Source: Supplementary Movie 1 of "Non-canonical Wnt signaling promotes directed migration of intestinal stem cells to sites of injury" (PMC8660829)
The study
The authors image intestinal stem cells (ISCs) in dissected, living whole-mount intestines of adult female Drosophila, and test how these cells behave with and without tissue damage (oral infection with Ecc15 bacteria, or laser ablation) and which signals are involved.

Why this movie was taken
It is the mock-treated, undamaged condition, to be compared with a movie of an infected gut. The fly was fed 5% sucrose for 16 h, then the gut was dissected and the posterior midgut imaged ex vivo by confocal microscopy. ISCs express a cytoplasmic fluorescent protein (green; called GFP in the movie description, eYFP in the main text) and nuclear mCherry-NLS (red; yellow to orange where it overlaps green). Other cell types are not labelled. Small coloured dots and lines are drawn tracks of the centre of each tracked nucleus, one colour per cell. Single panel, 63 x 63 µm (about 0.27 µm per pixel). One frame every 10 min; printed clock is hours:minutes:seconds, 00:00:00 to 02:30:00.

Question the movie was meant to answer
What do the shape and position of ISCs do over 2.5 h in an undamaged intestine?

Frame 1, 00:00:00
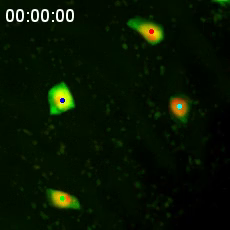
The posterior midgut is lined by a single-layered epithelium, mostly large absorptive enterocytes with scattered secretory enteroendocrine cells. Small intestinal stem cells (ISCs) sit at its base, against the basement membrane and visceral muscle. From other work, ISCs divide to renew themselves and produce enteroblasts, which become enterocytes, or enteroendocrine precursors; turnover is slow in a healthy gut, and damaged enterocytes send cytokine and growth-factor signals that speed it up. This sucrose-fed gut sets the baseline: do ISCs hold their shape and place when no damage calls on them?

The ISCs start as isolated single cells: four tracked nuclei lie roughly 20–30 µm from their nearest tracked neighbour, and part of another GFP-positive cell enters at the edge. The dark tissue between them is not empty but presumably filled by unlabelled enterocytes and other cells. mCherry-NLS marks one compact nucleus per tracked cell, filling much of a body only about 5–8 µm wide and 8–11 µm long, with no mitotic figure evident. GFP shows the cytoplasm as a thin rim drawn into short corners or a blunt taper: one ISC is angular, two are elongated, one is nearly round. These shapes probably reflect wedging between enterocyte bases, though a short protrusion would look similar, and a single frame cannot tell whether any cell is moving.

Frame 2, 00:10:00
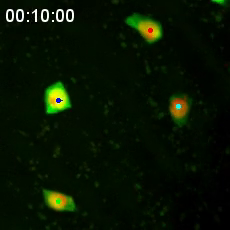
The ISCs are holding their places, and most of the small displacement looks like tissue carrying them rather than cells crawling. The angular ISC and the elongated one on the same side of the field each shift about 1.3 µm, the other elongated ISC about 0.7 µm, and the roundest ISC's nucleus only about 0.2 µm. Faint specks in the unlabelled tissue beside the first pair shift about 1 µm in the same direction, as expected if that part of the epithelium moved as a sheet. Specks beside the roundest ISC seem to shift about 1 µm roughly the opposite way, so the gut wall is probably stretching a little between the two sides. Slight contraction or relaxation of the visceral muscle, or settling of the dissected gut, could cause such uneven movement.

The angular ISC keeps its corners through the shift, with no new protrusion leading the way, which fits a cell wedged between its neighbours. The roundest ISC shows a little more GFP cytoplasm at its ends; this could be slight spreading, or a small focus change. Every tracked nucleus stays single and compact, with no sign of division.

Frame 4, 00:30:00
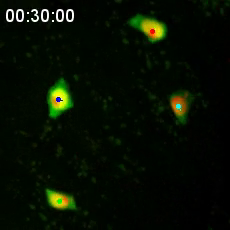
The ISCs stay anchored while the tissue under them rocks, and the angular one changes shape. Between 20 and 30 min the angular ISC's two opposite corners draw out into tapers, lengthening the cell from about 9 to 10–11 µm while it narrows by nearly 1 µm and keeps about the same area. Its nucleus shifts about 0.8 µm, roughly in the direction of the specks beside it, so the cell extends both ways around its nucleus rather than sending out one leading edge and following it. The cell may be remodelling its cytoskeleton, or shifting enterocyte bases may be squeezing it; the matching narrowing fits squeezing well, though a small change in focal depth remains possible. Passive wedging alone is therefore less certain than it seemed.

The whole field slides slightly one way by 20 min, then swings back by 30 min, with specks moving about 1–2.5 µm and most on the roundest ISC's side. All four nuclei follow, by about 0.6–1.5 µm, so the gut wall is probably rocking through muscle activity or settling. The edge cell disappears from view in the same swing, probably carried just outside the field, since only a sliver was visible. The roundest ISC also becomes more tapered at one end. The four tracked nuclei remain single, without visible division.

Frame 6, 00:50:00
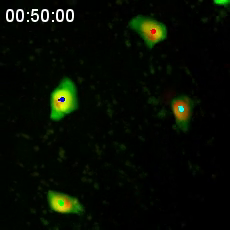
The ISCs keep remodelling their outlines without leaving their places. The angular ISC's narrow taper fills out into a broad, rounded lobe by 40 min and keeps that form at 50 min, and the cell's projected area grows by about a fifth, so its cytoplasm has probably spread along the epithelial base. The elongated ISC on the same side gradually extends one blunt end by about 0.8 µm beyond its nuclear shift, the roundest slightly lengthens its tail, and the remaining ISC gains a short corner by 50 min. Modest cytoskeletal activity could produce such local extensions, though deformation by neighbouring enterocytes or a focal shift remains possible.

The nuclei move only about 0.1–1.4 µm per interval, and nearby unlabelled specks drift comparably, so tissue motion explains most of this. The edge cell's return supports the earlier view that it was carried outside the field. Every tracked nucleus stays single; a faint mCherry haze beside the roundest ISC may be an out-of-focus nucleus, but does not show division. Undamaged ISCs therefore seem positionally stable but not rigid in shape.

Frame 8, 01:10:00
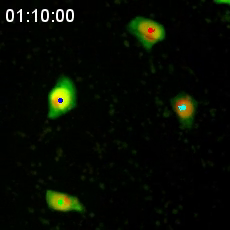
The ISCs remain anchored in an epithelium that seems to be gently stretching, while two of them change outline. The angular and both elongated ISCs drift about 0.6–0.7 µm over the interval, whereas the roundest ISC drifts about 1 µm away from them, widening its gap from the angular ISC by more than 1 µm. Unlabelled specks on the two sides also separate, so uneven muscle relaxation or settling of the gut probably carries the cells apart, without any of them crawling.

The elongated ISC nearest the roundest reshapes most clearly. Its short corner grows by about another 0.5 µm while its blunt end draws in by a similar amount, so the cell becomes broader and more triangular around a nucleus that hardly moves. This looks like cytoplasm shifting from one extension to another, as local cytoskeletal remodelling would do, although uneven pulling by neighbouring enterocytes could too. The roundest ISC broadens slightly, from about 6 to 7 µm, and its tail shortens; its nucleus looks a little wider too, so stretching or a changed optical plane is plausible. The angular ISC keeps its lobe, and the elongated one on its side sharpens its taper.

The mCherry haze disappears by 60 min, and the four tracked nuclei stay single, giving no evidence of division.

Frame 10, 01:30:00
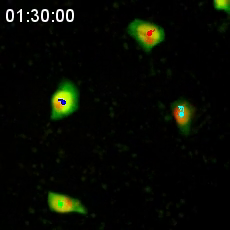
The epithelium shifts again and carries its ISCs with it, unevenly. By 90 min the roundest ISC's nucleus has moved about 2 µm, mostly after 80 min, and the edge cell has slid roughly 2 µm into the field, while the other three nuclei move about 0.6–0.9 µm in broadly the same sense. Specks beside the roundest ISC travel about 1 µm and those elsewhere about 0.3–0.7 µm, so one side of the gut wall is probably being strained, perhaps by visceral muscle or by settling.

Tissue carriage does not cover all of the roundest ISC's movement: between 80 and 90 min it shifts more than 1.5 µm relative to its nearest speck. Nucleus, GFP cytoplasm and tail go together, with no leading protrusion. Its mCherry and GFP no longer line up well at one flank, so the tissue was perhaps still moving, or tilting in depth, while this frame was scanned; a single frame cannot establish crawling. The cell also narrows again, and its nucleus with it. This reversal makes passive stretching or a focus change more likely than lasting remodelling behind its earlier broadening.

The angular ISC keeps its broad lobe, now slightly shorter, and the elongated pair keep their tapers.

The edge cell now shows mCherry overlapping its GFP, which supports its identity as another ISC. No nucleus divides.

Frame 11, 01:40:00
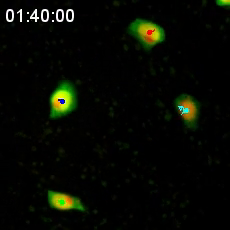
The roundest ISC springs back to its usual place in the tissue as the strain on its side of the gut eases. Its nucleus moves about 2.3 µm and the cell body about 2 µm, while the edge cell withdraws by about 1.6 µm, undoing much of its earlier slide into the field. The other three nuclei shift only about 0.3–0.7 µm.

The specks beside the roundest ISC move only about 0.3 µm, so this is not simple carriage by the sheet. Yet the cell ends at nearly the same offset from its nearest speck as at 80 min, within about 0.6 µm. It has therefore recoiled from a brief displacement rather than slipped to a new position in its niche. Its nucleus, front and tail move together with no leading protrusion, so elastic recoil, or the end of movement or tilting that affected the previous frame, seems more likely than crawling.

The roundest ISC and its nucleus widen again, which fits reversible stretching or focus change. The angular ISC's lobe shortens a little further and the corner of the elongated ISC nearest the roundest begins to withdraw, each by about 0.3–0.4 µm. The other elongated ISC keeps its shape, and no nucleus divides.

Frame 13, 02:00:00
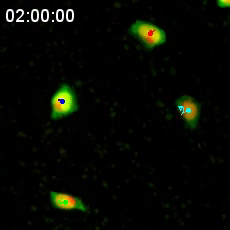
The epithelium now drifts almost as one sheet, while two ISCs draw in their extensions. All four tracked cells move about 0.3–0.8 µm broadly toward the side with the roundest ISC. The unlabelled specks beside them follow by about 0.2–0.5 µm, which again favours carriage by settling or muscle relaxation.

The angular ISC continues to draw back its lobe, by about another 0.5 µm, until the broad lobe has become a narrow point and the corner beside it stands out more sharply. The whole cell has shrunk in outline since 90 min, by about 15%, while its nucleus stays round and nearly in place. The elongated ISC nearest the roundest also loses most of its added corner, returning toward its earlier blunt, tapered form. These are probably local withdrawals of cytoplasm, perhaps by cortical actomyosin; squeezing by enterocytes or a focal shift could look similar, and their overlap in time means a shared tissue or focus change cannot be excluded. Each extension lasted about an hour but was reversible, and neither led its cell anywhere.

The other elongated ISC moves most, and its nucleus comes slightly closer to the tip of its taper. The roundest keeps its form, and no nucleus divides.

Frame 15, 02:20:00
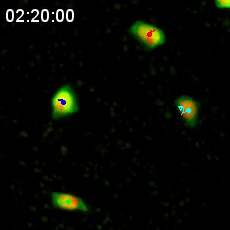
The ISCs stay in place, and the clearest movement is one nucleus advancing inside its own cell. The elongated ISC on the angular cell's side moves its nucleus about 0.9 µm toward the tip of its taper, while specks beside it move only about 0.3 µm and the tip gains about 0.5 µm. The rear of the cell follows by about 0.6 µm. This could be slow nuclear repositioning with the rear drawn along, or the nucleus being squeezed forward by neighbouring enterocytes.

The other cells hardly shift: the angular, the other elongated and the roundest ISC move about 0.2–0.4 µm, and the edge cell about 0.5 µm out of step with the angular side. Unlabelled specks on the two sides converge by a few tenths of a micrometre, so the gut wall may be recoiling slightly after its earlier stretching, through elasticity or mild visceral muscle shortening. This is near the limit of what the frames can show.

At 130 min both reporters dim in all four tracked ISCs and the specks nearly vanish, then all recover. This is a focus or detection change, not lost expression, and it makes outlines in that frame unreliable. The angular ISC has not rebuilt its broad lobe, and no nucleus divides.

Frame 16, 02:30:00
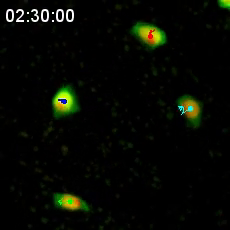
The ISCs end the movie still in their own places, as a gently moving gut wall carries them along. The tracked nuclei shift about 0.1–0.7 µm broadly toward the roundest ISC's side, least for the angular ISC and most for the roundest, and the edge cell moves about 0.7 µm that way. The unlabelled specks also follow, by about 0.2 µm near the angular ISC but 0.5–0.6 µm near the roundest, so the tissue has probably begun to stretch again, through muscle relaxation or settling. The elongated ISC on the angular cell's side moves its nucleus another 0.5 µm toward its taper, about 0.2 µm more than its specks. The angular ISC's sharpened corner and the roundest ISC's slight widening are too small to call active reshaping.

Over 2.5 h, each nuclear track spans only about 2–3.5 µm, less than a cell length, and much of that is shared with the tissue; the roundest ISC, which ends farthest from its start, lies at nearly its original offset from its nearest speck. The four ISCs kept single nuclei, with no visible division, and their modest outline changes never became migration. In this undamaged gut, ISCs are therefore positionally stable but slightly pliable, probably because little damage signalling reaches them; this movie alone cannot test that cause.

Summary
In the adult fly midgut, ISCs sit singly beneath a layer of enterocytes, against the basement membrane and visceral muscle. From other work, they divide slowly in a healthy gut and respond to signals from damaged enterocytes. In this undamaged gut, four ISCs were tracked throughout and remained separate, short-cornered cells, each with one nucleus and no visible division. The angular ISC lengthened at both ends by 30 min, spread one end into a broad lobe from 40 min, and gradually withdrew it between about 90 and 120 min, without relocating. The elongated ISC nearest the roundest grew a short corner from 50 min and lost most of it by 120 min. The other elongated ISC lengthened its taper by 90 min, and its nucleus then moved toward that end. The gut wall rocked at 20–30 min and stretched unevenly over the movie, probably through muscle activity or settling, and carried ISCs with it: the roundest moved about 3 µm, yet ended at nearly its original offset from the nearest tissue speck. The ISCs are therefore settled but pliable.

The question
In this undamaged gut, ISCs largely keep their places and change shape only modestly. From 0 to 150 min, the four nuclei end about 0.7–3.3 µm from where they began, less than a cell length, and their bodies stay compact or gently tapered. Frames at 0, 30, 90 and 150 min show this best; the angular cell's lobe at 70 min and its loss by 120 min show the largest reversible shape change. The movie answers clearly for these four cells over 2.5 h, but only partly for ISCs in general. It is one small field, and tissue drift and focus blur small movements. In the paper's infected-gut movie, several tracked nuclei end roughly 8–14 µm from their start within 160 min, which makes the contrast plain; other explant work also reports progenitors becoming highly motile after chemical damage (PMC9578704).

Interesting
First, one elongated ISC extends its taper by about 1.2 µm relative to its nucleus between 40 and 90 min; the nucleus then moves about 2.4 µm that way by 150 min and the cell's rear follows by about 1.6 µm, while nearby specks move only about 1–1.3 µm. This could be slow nuclear repositioning or a small, stalled step of migration. I am moderately sure of the sequence, but unsure it is active. Membrane and actin reporters, drift-corrected 3D tracking and Rac or myosin inhibition would test it.

Second, the roundest ISC jumps more than 1.5 µm relative to its nearest speck at 90 min and returns by 100 min. Its two reporters are poorly aligned in that one frame, so movement during scanning or a tilt in depth is likely; a real elastic displacement is possible. Faster z-stacks with labelled basement membrane and enterocyte borders would decide.

Third, the roundest ISC has less GFP relative to mCherry than the angular one throughout, though its ratio climbs from about 0.6 to 0.8 while the angular cell's stays near 1.2. The difference is clear; its meaning is not. It could reflect depth, expression variation or early commitment. Z-stacks followed by Delta and Notch-reporter staining of the same cells would distinguish these.

